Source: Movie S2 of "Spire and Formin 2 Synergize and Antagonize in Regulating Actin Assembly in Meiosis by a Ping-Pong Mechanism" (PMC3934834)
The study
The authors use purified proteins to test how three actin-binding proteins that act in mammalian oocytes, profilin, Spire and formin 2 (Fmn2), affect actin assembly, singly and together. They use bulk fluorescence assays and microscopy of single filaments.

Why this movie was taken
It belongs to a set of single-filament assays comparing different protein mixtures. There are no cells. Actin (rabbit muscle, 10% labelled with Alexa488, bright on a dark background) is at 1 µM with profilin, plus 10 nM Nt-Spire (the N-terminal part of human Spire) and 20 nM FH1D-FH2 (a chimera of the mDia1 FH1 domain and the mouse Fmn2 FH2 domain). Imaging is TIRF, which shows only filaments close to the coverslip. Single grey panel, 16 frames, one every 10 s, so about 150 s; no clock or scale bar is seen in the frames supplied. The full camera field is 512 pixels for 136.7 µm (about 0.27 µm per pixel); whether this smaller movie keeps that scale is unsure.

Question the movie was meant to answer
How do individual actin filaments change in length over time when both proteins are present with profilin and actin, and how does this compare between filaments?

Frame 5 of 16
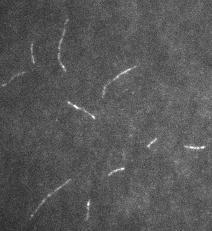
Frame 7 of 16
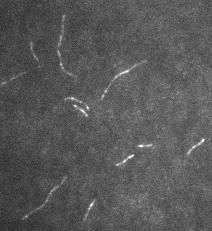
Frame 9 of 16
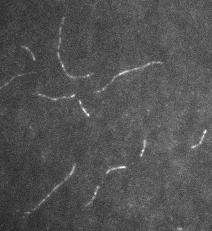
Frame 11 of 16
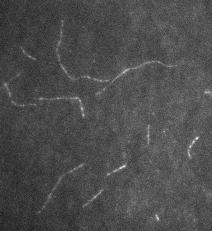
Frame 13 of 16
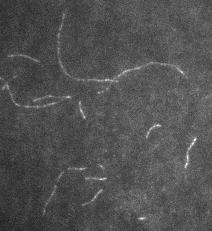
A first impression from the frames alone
Long arrest followed by an abrupt switch to full-speed growth. Seen: the filament keeps nearly the same length from about 40 to 100 s while other ends elongate, then lengthens by roughly 60% over frames 11-13, close to the established fast rate. Known from other work: Spire caps barbed ends and can recruit a formin that displaces it. Inference: this is a handover from a Spire-held end to formin. The arrest is flatter than the creep expected of a free end, making it a stronger candidate for a Spire-held state than the other short filaments.

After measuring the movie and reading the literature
Paused actin filament resumes fast growth
One short actin filament stopped growing for about 70 seconds and then lengthened at about full formin speed; the source paper already describes, plots and measures this kind of Spire-then-formin switching, although in this filament neither protein can be seen.

What could not be shown comes first. Neither Spire nor formin is labelled, so which one holds the filament end is untested. A flat spell is also not proof of Spire: in the movie without Spire, 2 of 7 short tracks have a flat stretch of eight frames, one noisy and one in a visibly steady filament. And the search for a hidden tail would have missed a segment as faint as the dim end of a neighbouring filament.

The observation itself holds for this one filament. Traced by hand, it stays near 20 px from frame 4 to frame 11, with a slope of -0.4 +- 1.4 subunits per second. A free end should add 8.8, about 6 px in that time, and a flat line fits much better (squared error 5.2 against 40.2). From frame 11 to 13 it gains 13 px, about 65 subunits per second, close to the paper's formin rate of 63.6-63.8. That rate rests on two intervals. The filament then meets the image edge and is crossed by another. Automatic tracking gives the same three lengths for frames 11-13 but misreads one arrested frame.

The best reading is that Spire held the end, formin was recruited, and growth resumed, at about 75%. The paper's constants make an arrest this long ordinary (32% last 70 s or more) and a fast run from a free end rare (1-1.5%). These numbers borrow the authors' model and only show consistency. In the no-Spire movie 0 of 7 short tracks restart at full speed. A dim segment settling into view, or a pause unrelated to Spire, remain possible at about 8% each.

None of this is new. The paper cites this movie for filaments that alternate fast and arrested growth, marks two others in the same field and plots traces with pauses, shows arrest-then-restart kymographs and measures both exchange reactions, and draws the cycle. The synopsis repeats it, and similar exchange is known for capping protein and formins. What is left is one unmarked further example.

The filament is also dim from the start, nearer to one fast filament than to one bright short one. That might mean formin built it before the arrest, but single neighbours under uneven light cannot settle it.

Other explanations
1. Hidden or dim segment settling into the TIRF field (about 8%). The tail test does not exclude a faint segment: strips beyond both ends in frames 8-11 are within background (8 of 8 below its 95th percentile), whereas the filament itself scores 85-105; but the visibly faint far-left filament's dim end also scores only 3, so the test misses tails that dim. For: that neighbour fades along its length. Against: graded gain at the formin rate.

2. Pause without Spire (damaged, stuck or formin-bound paused end) that recovers (about 8%). For: flat spells in S1. Against: 0 of 7 short S1 tracks then restart at full speed.

3. Free end that later catches formin (about 4%). Against: the 70 s plateau does not fit 8.8 su/s; the paper's free-end wait is near 6800 s.

4. End-to-end joining (about 2%). Against: gains of 5, 8 and at least 8 px rather than one jump.

5. Tracing or identity error (about 3%). Against: isolated in frames 4-13; automatic tracks agree at frames 11-13. Unsafe after frame 14.

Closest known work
PMC3934834 (source; opened) is nearest: same movie, behaviour and mechanism, with rates. Left as new: only that this particular unmarked filament is another example.

PMC3934830 (synopsis; opened): states the alternation and kick-off.

PMC4660058 (opened) and PMC4660045 (opened): capping protein and formin (mDia1; also FMNL2 in 4660058) share and exchange a barbed end; 4660045 sees labelled proteins and resumed growth. Differs: capping protein, not Spire.

PMC10326068 (abstract only): twinfilin helps formin replace capping protein.

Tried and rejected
First automatic tracker crashed; the fixed one under-read lengths at dim gaps and made 11 of 42 windows in six slow S1 tracks look flat. A gap-tolerant version lowered this to 7 of 40 in seven short tracks but did not remove it, so no fraction of arrested filaments is claimed. The frame-14 half-maximum length (24 px) was dropped because the trace broke at a dim gap and the image edge. A second pause in frames 15-16 was not claimed (crossing filament). The tail test lacks sensitivity to faint segments. A literature search on label brightness gave no direct match among titles and openings.

